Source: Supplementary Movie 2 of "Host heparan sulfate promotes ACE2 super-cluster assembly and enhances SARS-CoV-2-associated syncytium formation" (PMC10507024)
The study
The authors ask how SARS-CoV-2 spike on the surface of one cell drives fusion with neighbouring cells carrying its receptor ACE2, and whether cell surface heparan sulfate plays a part. They use a co-culture of human 293T cells: effector cells transfected with Delta-variant spike (C-terminal tail removed so that more reaches the surface) plus mCherry are added in suspension to a layer of acceptor cells stably expressing ACE2-GFP.

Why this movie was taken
It is a live view of the co-culture over time. Magenta is mCherry, marking the spike-expressing cells; spike itself is not labelled. Green is ACE2-GFP, the tagged receptor in the acceptor cells. No drug or knockout is mentioned for this movie, so it is probably the untreated condition. One panel: a 3D confocal volume in a box, viewed at an angle. In this assay, imaging starts about 1 min after the effector cells are added. The printed clock runs from 0 to about 19 min 54 s over 70 frames, about 17 s apart if evenly spaced. Scale bar 10 µm.

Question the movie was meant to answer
When a spike-expressing cell meets an ACE2-GFP cell, what happens, if anything, to the distribution of ACE2-GFP, to the mCherry and to the two cells, and when?

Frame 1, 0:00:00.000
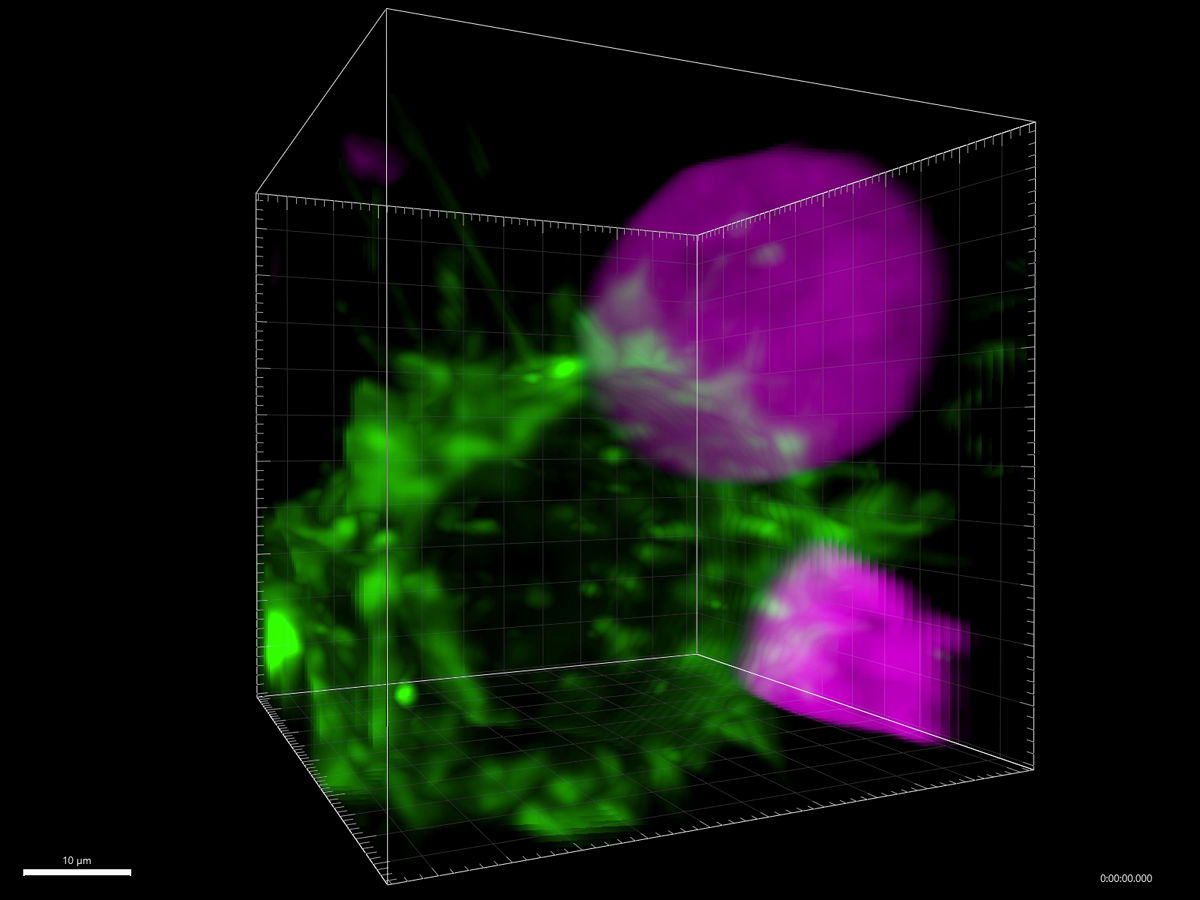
The acceptor cell is presenting ACE2 to two spike-expressing cells, and there is no sign yet that any of them have fused. ACE2 is a membrane protein, so ACE2-GFP traces the acceptor's ruffled surface and thin protrusions around a dark cell body; the scattered interior puncta are probably vesicles, or small folds on the near or far surface. mCherry fills the effector cytoplasm. One effector is still rounded, as expected of a cell just added in suspension, while a brighter one is cut off by the edge of the volume.

From other work, spike binds ACE2 and, once cleaved by proteases, inserts its fusion peptide into the opposing membrane and refolds, pulling the two bilayers together until a pore opens. Heparan sulfate may help spike engage the receptor. A pore wide enough for proteins would let mCherry enter the acceptor.

Acceptor membrane already seems to lie against the round effector, with ACE2-GFP sheets and patches along its underside and a bright spot at the contact's edge. That may be early receptor capture, or simply ruffles seen through the projection. mCherry remains sharply confined, so the cytoplasms appear separate. The test is whether ACE2 gathers at these contacts, and whether mCherry then crosses.

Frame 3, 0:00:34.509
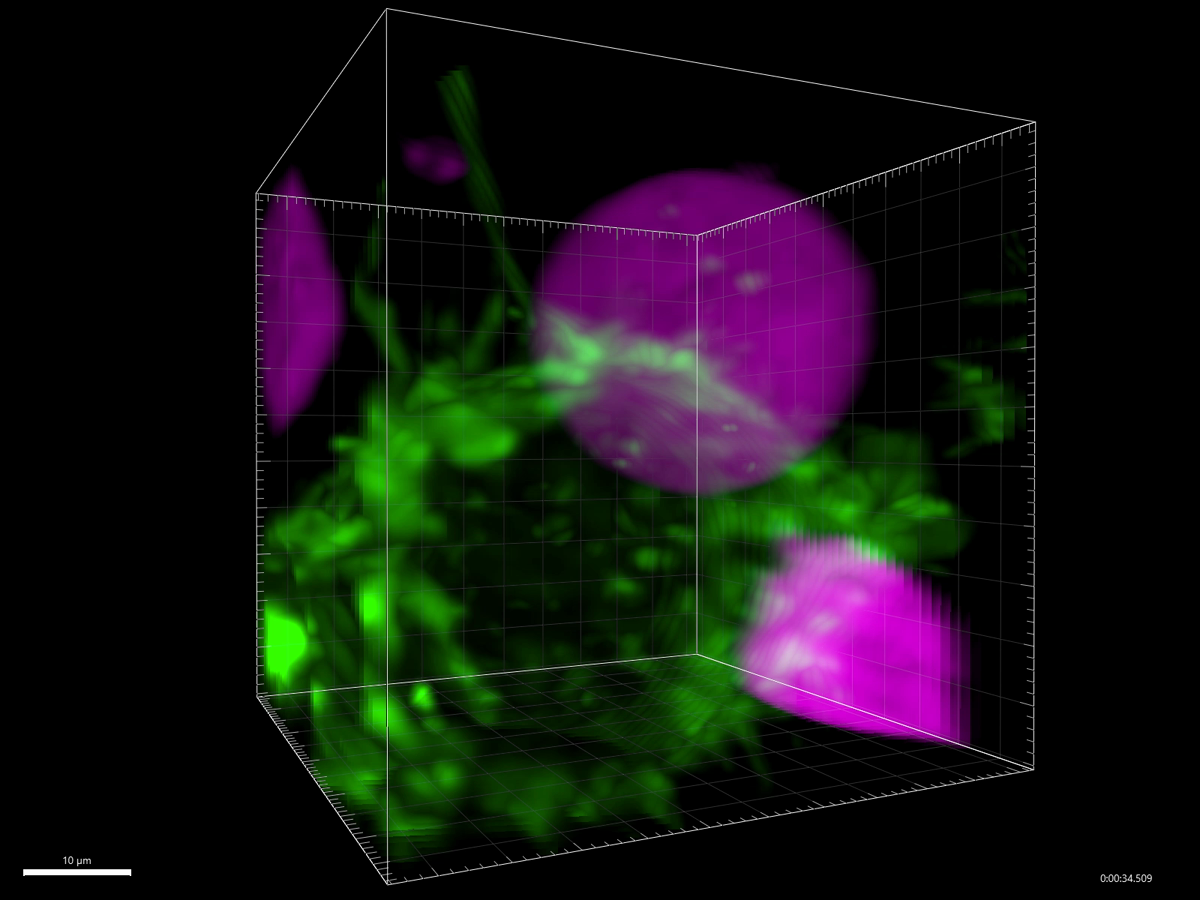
The round effector is settling onto the acceptor, and the two are building a broader, better-defined contact while remaining separate cells. Over 35 s the effector shifts about 6 µm across the acceptor's surface while the acceptor itself stays put. The ACE2-GFP patches and spikes along the effector's underside give way to a more continuous curved band, brightest where the acceptor's ruffled margin meets it.

Spike probably binds ACE2 on these ruffles and tethers the membranes, so further movement brings more receptor into contact. The band could be true ACE2 accumulation, with mobile receptor trapped by spike, but acceptor membrane folded into a rim or seen edge-on would also look brighter. The speed and the effector's travel make simple settling a large part of the change.

The acceptor's ruffles and protrusions are also remodelling away from this contact. A third effector has come into view, cut off by the volume, beside the acceptor's flank opposite the brighter one. mCherry still stops sharply at the effector boundaries, so there is no evidence of a protein-sized pore.

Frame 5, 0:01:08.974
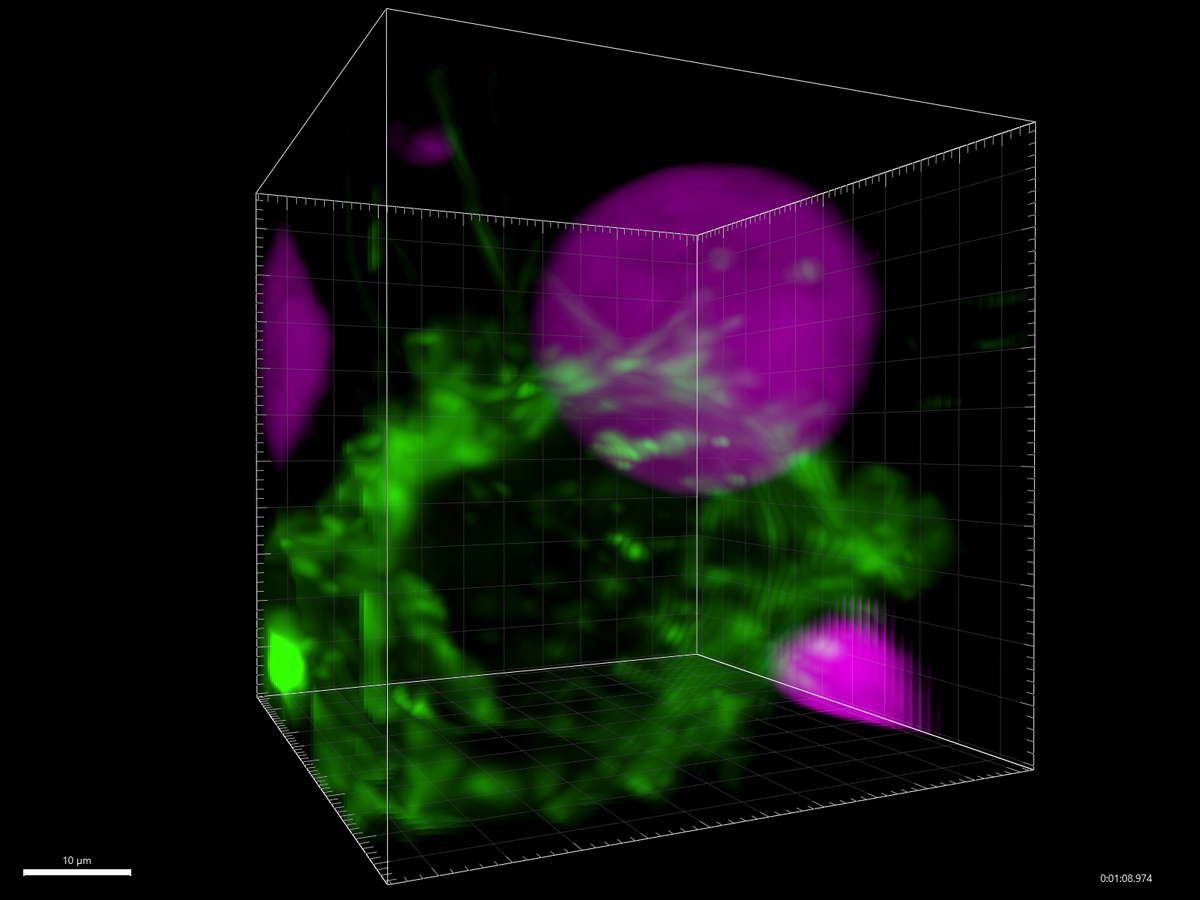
The round effector has paused on the acceptor, consistent with tethering, while the acceptor's membrane keeps reorganising against it. The earlier ACE2-GFP band has loosened into crossing thin strands that look like filopodia or ruffle edges, so it was probably mostly folded membrane rather than a stable receptor build-up. Lower on the contact, a small patch has grown within about 35 s into an elongated row of bright ACE2-GFP clusters. Spike could be trapping mobile receptor there, but a new ruffle could look the same; persistence would favour capture.

The brighter effector shows less and less of itself, yet what remains is just as bright and no mCherry appears in the acceptor. It is therefore probably withdrawing beyond the imaged volume rather than emptying through a fusion pore. The acceptor margin beside it rounds into a broad ruffle. The round effector remains spherical with a sharp mCherry boundary, so there is still no sign of cytoplasmic mixing.

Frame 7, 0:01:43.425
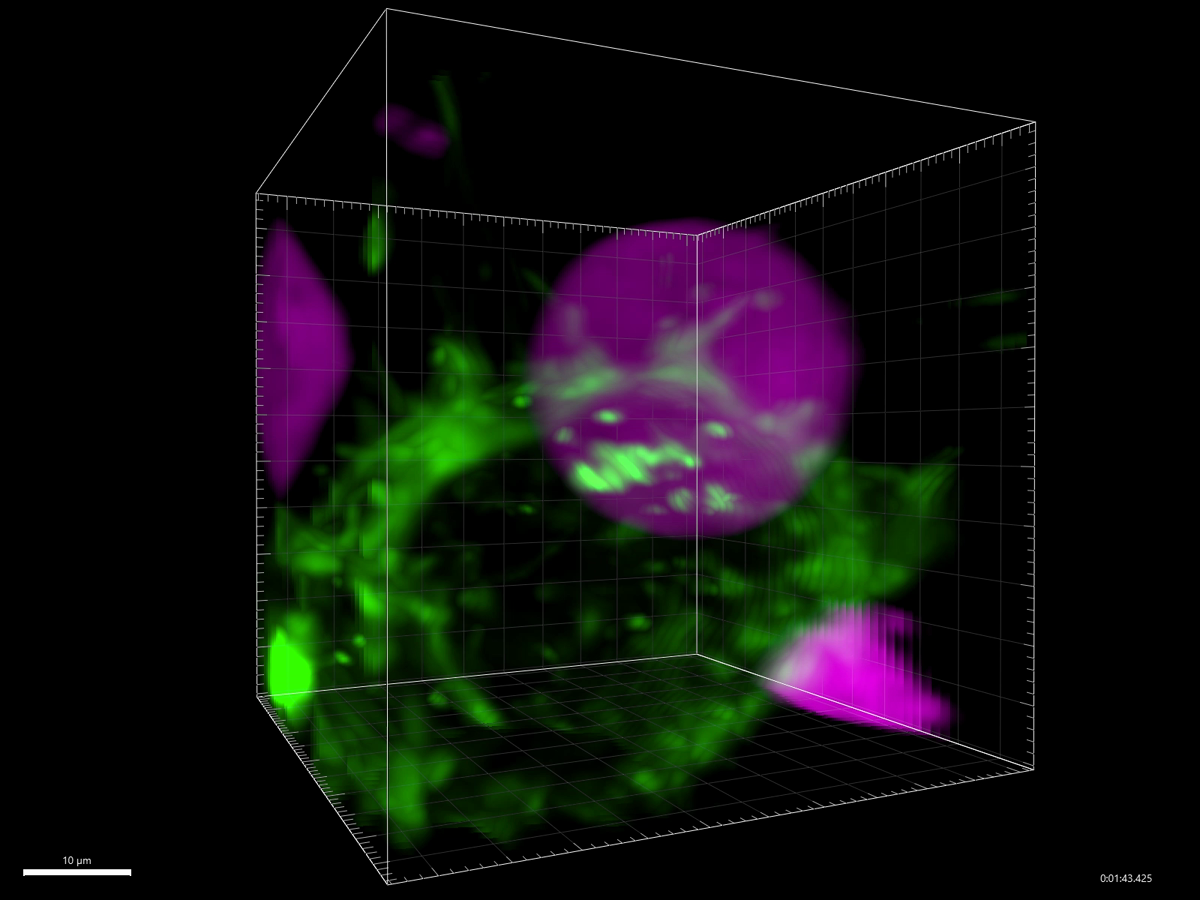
Spike on the round effector now appears to be capturing ACE2 at the contact. The row of ACE2-GFP clusters on its underside has persisted, grown thicker and become brighter than most of the acceptor's nearby ruffles, while separate new spots have appeared around it. This persistence and strengthening favours receptor capture over a passing ruffle. In other co-cultures, spike and ACE2 gather almost at once into long-lived, synapse-like clusters at ACE2-bearing protrusions (PMC8104966). Spike trimers probably bind and hold ACE2 that diffuses into the contact, and because both proteins are multimeric they could cross-link into patches; tens of seconds is enough for membrane proteins to travel micrometres. Local folding could still add brightness.

The effector has moved again, by about 5 µm, further onto the acceptor's cell body. That movement probably brings more membrane into contact and helps seed the new spots. Higher up, the acceptor's thin strands have merged into a smoother arch with a branch reaching along the effector.

The brighter effector shows more of itself again, which argues against emptying through a pore. mCherry stays confined, so receptor clustering here comes before any detectable cytoplasmic mixing.

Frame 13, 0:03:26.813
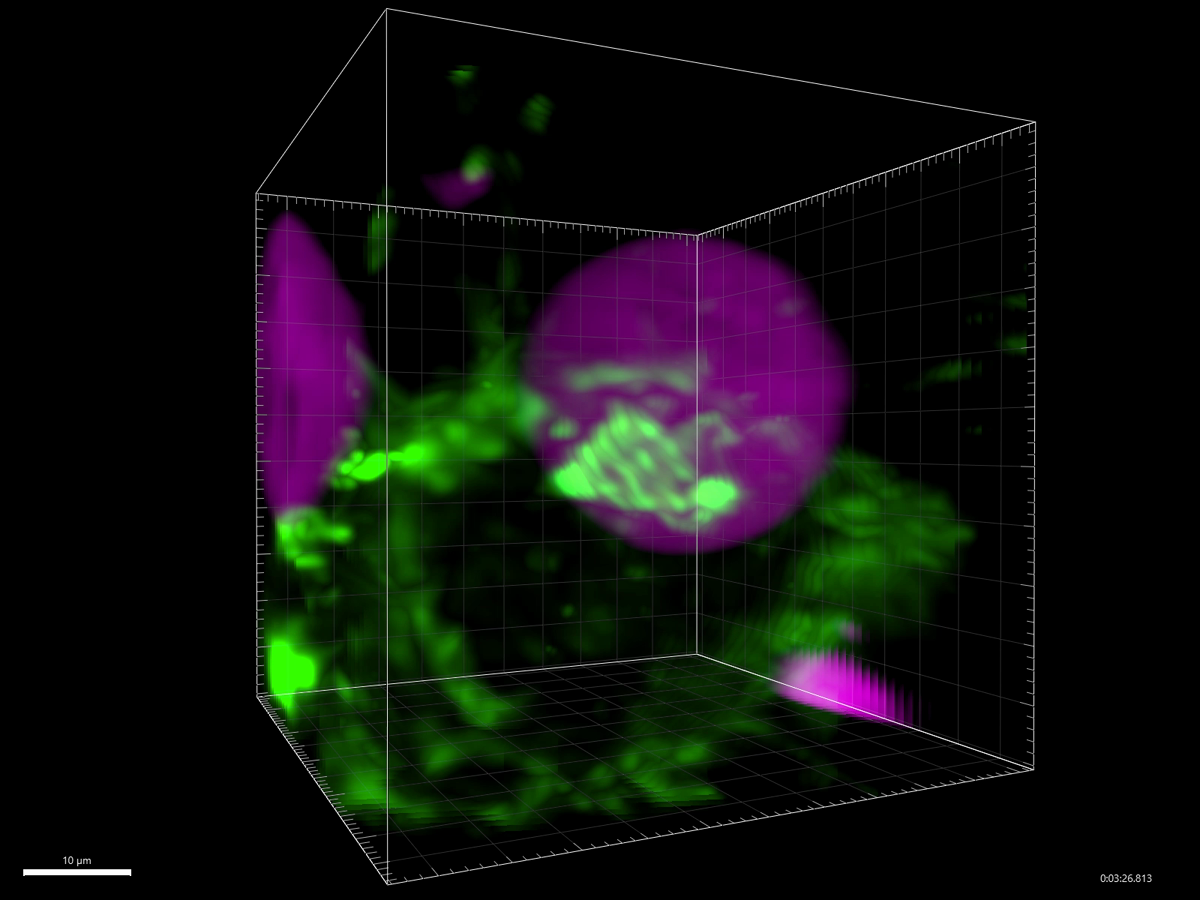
Spike on the round effector has probably drawn ACE2 into one large synapse-like patch. The separate ACE2-GFP clusters merged into a sheet by about 2:35, and since then the sheet has grown less while its two ends have become intensely bright. As more trimers engage, cross-linked receptor clusters would coalesce and spread. The brightest ends may be where incoming ACE2 is first trapped, or membrane folded or seen edge-on. The regular stripes could be optical-section steps across a sloping sheet, so I would not read them as molecular order.

The third effector, on the acceptor's other flank and partly outside the volume, now repeats the sequence: as more of it enters, ACE2-GFP clusters appear beside it at about 2:20 to 2:35 and brighten within a minute. A second site strengthens the case for contact-driven capture, though spike is unlabelled. No such clusters form beside the brighter effector, which shows ever less of itself. The acceptor's interior puncta fade, perhaps through recruitment or bleaching.

The round effector has barely moved and mCherry remains confined, so extensive receptor clustering still precedes detectable cytoplasmic mixing.

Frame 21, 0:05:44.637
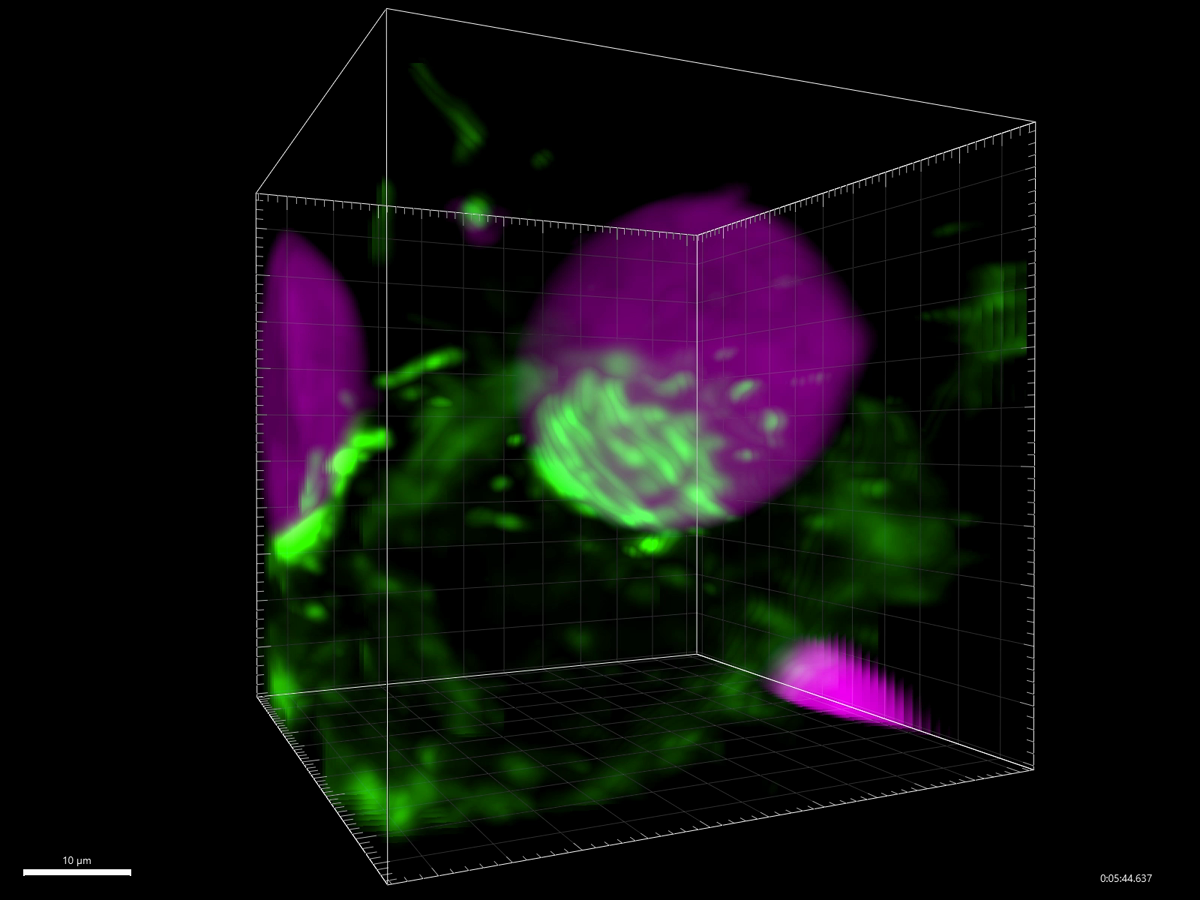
Spike is probably still drawing ACE2 out of the acceptor's wider surface and into the contacts. Beneath the round effector, the ACE2-GFP sheet spreads past its bright ends, which blend in by about 4:35, and becomes a broad cup around the effector's lower flank. The acceptor's ruffles and margins dim meanwhile. Bleaching could add to that dimming, but not to the growth at the contacts, so recruitment is the better explanation.

At the other effector, separate clusters join into a nearly continuous bright band along the interface by about 4:50, repeating the merging seen at the first site.

From about 4:35, and more clearly by 5:27, bright ACE2-GFP puncta appear in the acceptor near the main contact. They may be endocytic vesicles carrying engaged receptor, or membrane fragments or folds.

The round effector becomes less spherical and bulges at its top, perhaps through cortical remodelling as it adheres. mCherry remains confined, so there is still no detectable cytoplasmic mixing nearly six minutes in.

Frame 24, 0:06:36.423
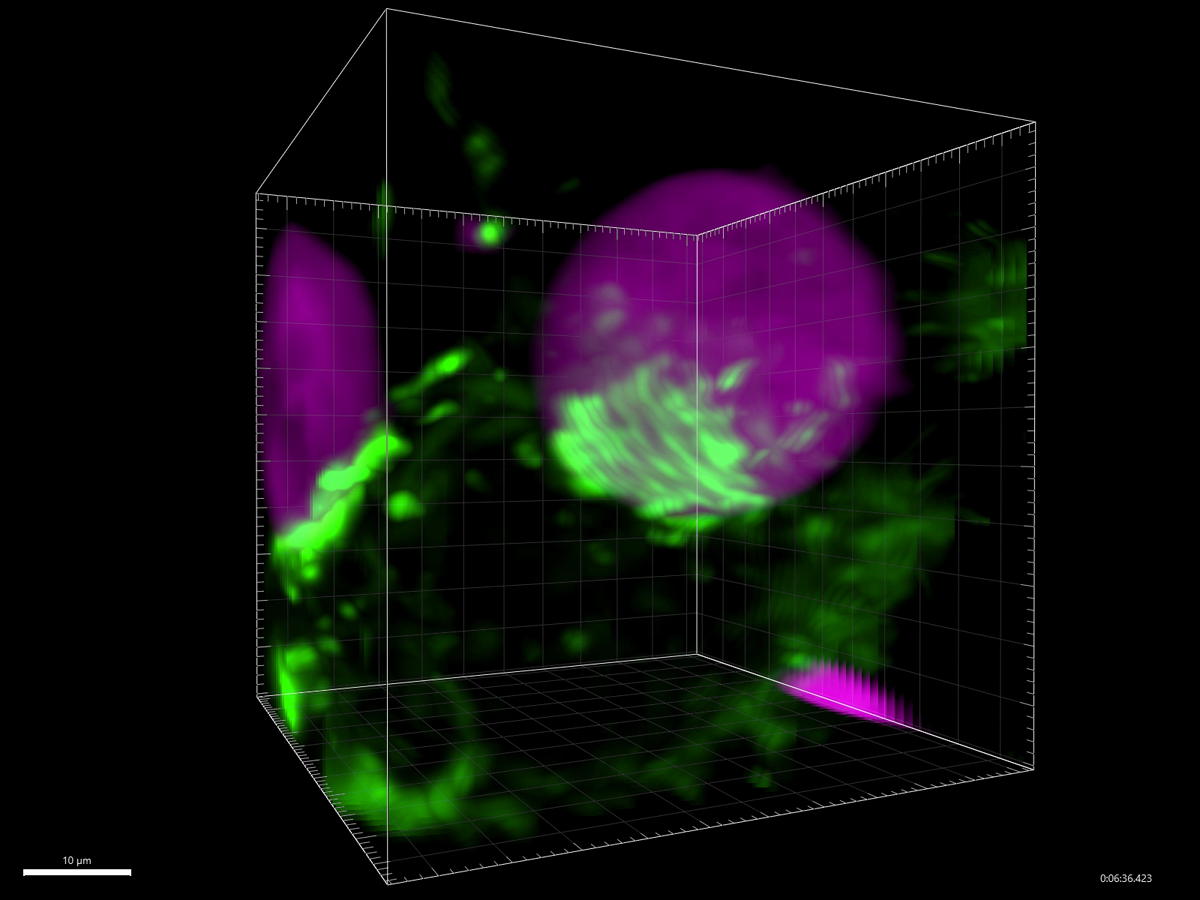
Spike and ACE2 now seem to bind the two cells firmly enough that they move as a unit at the contact. The round effector shifts by about 3 µm, and the ACE2-GFP sheet travels with it by the same distance instead of sliding off, although the rest of the acceptor hardly moves. The sheet keeps its size, while smaller ACE2-GFP patches extend on the effector's far flank, probably new capture sites. The effector is round again, so the bulge I linked to adhesion was probably transient cortical activity.

At the third effector, the ACE2-GFP band thickens and lengthens along the interface. Beside it, a bright ACE2-GFP body appears against the band by 6:19 and stands apart on the acceptor side by 6:36. It could be internalised receptor, but at 2 to 3 µm it is too large for a single ordinary endocytic vesicle; a vesicle cluster, large vacuole or membrane fold is possible.

The acceptor membrane between the contacts dims further, consistent with continued recruitment. mCherry remains confined, so there is still no detectable cytoplasmic mixing.

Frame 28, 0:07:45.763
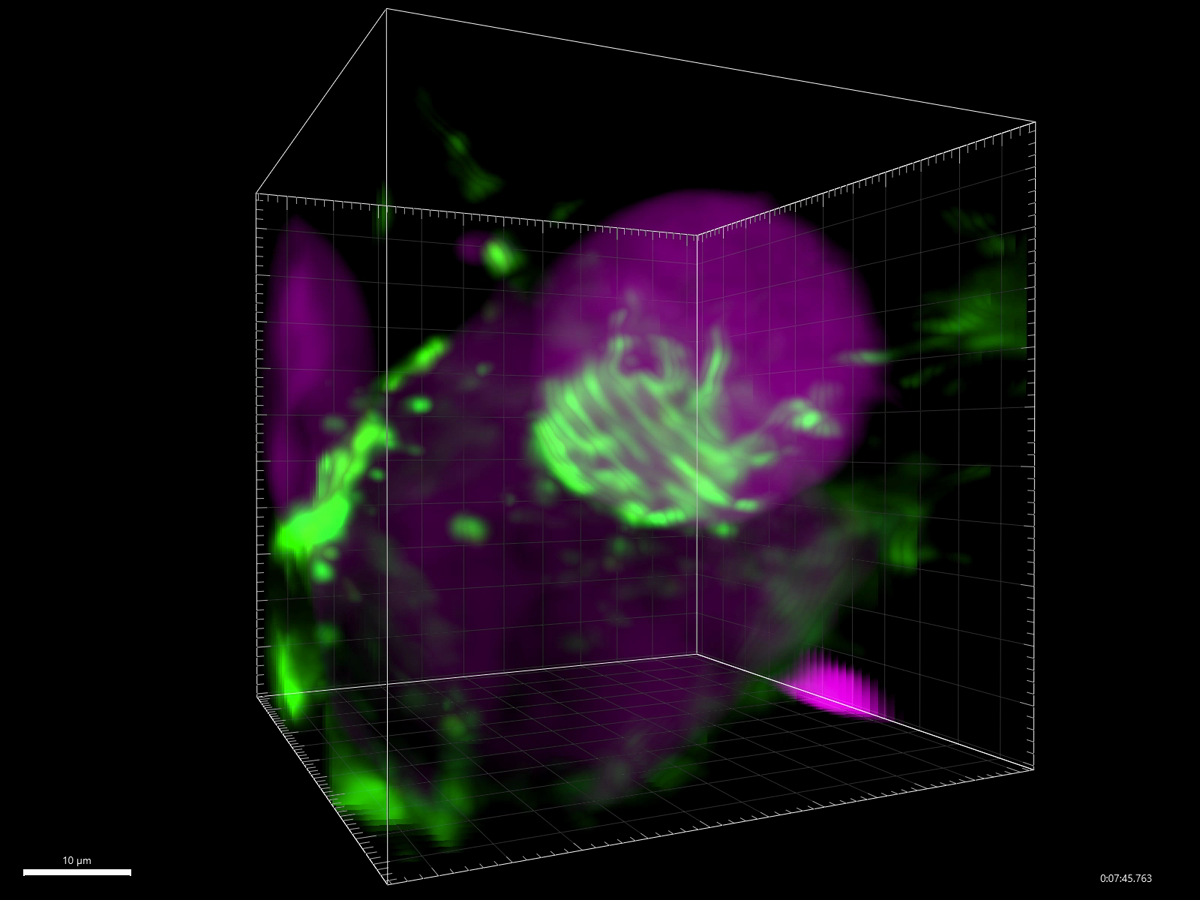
Spike has now opened at least one fusion pore wide enough for protein, and the acceptor is sharing cytoplasm with the third effector, the one partly outside the volume. mCherry is just detectable in the acceptor at about 6:54, then rises steadily until it fills the space bounded by the acceptor's ACE2-GFP margins. It comes about four and a half minutes after clear ACE2 clustering at that effector, so receptor capture precedes content mixing. mCherry should diffuse across a cell within tens of seconds, so a rise lasting more than a minute suggests that passage through narrow pores is limiting.

The third effector is the likely source: its mCherry begins to fall at about 6:36 and is down by roughly a third by 7:45, while its visible outline shrinks only slightly, so it is emptying rather than just leaving view. The round effector, which formed its patch first, shows no loss. A small leak from it, or from the brighter effector mostly outside the volume, cannot be excluded.

The cells keep their shapes and both ACE2-GFP contacts persist, so no pore has yet merged the cell bodies. Loops and gaps open at the upper edge of the round effector's sheet, perhaps from membrane remodelling. The large ACE2-GFP body drifts roughly 6 µm from the third effector's band, making an internal compartment likelier than a fold. It left just before mCherry appeared; in other co-cultures pores often widen after a receptor–spike cluster retracts into the ACE2 cell (PMC8104966).

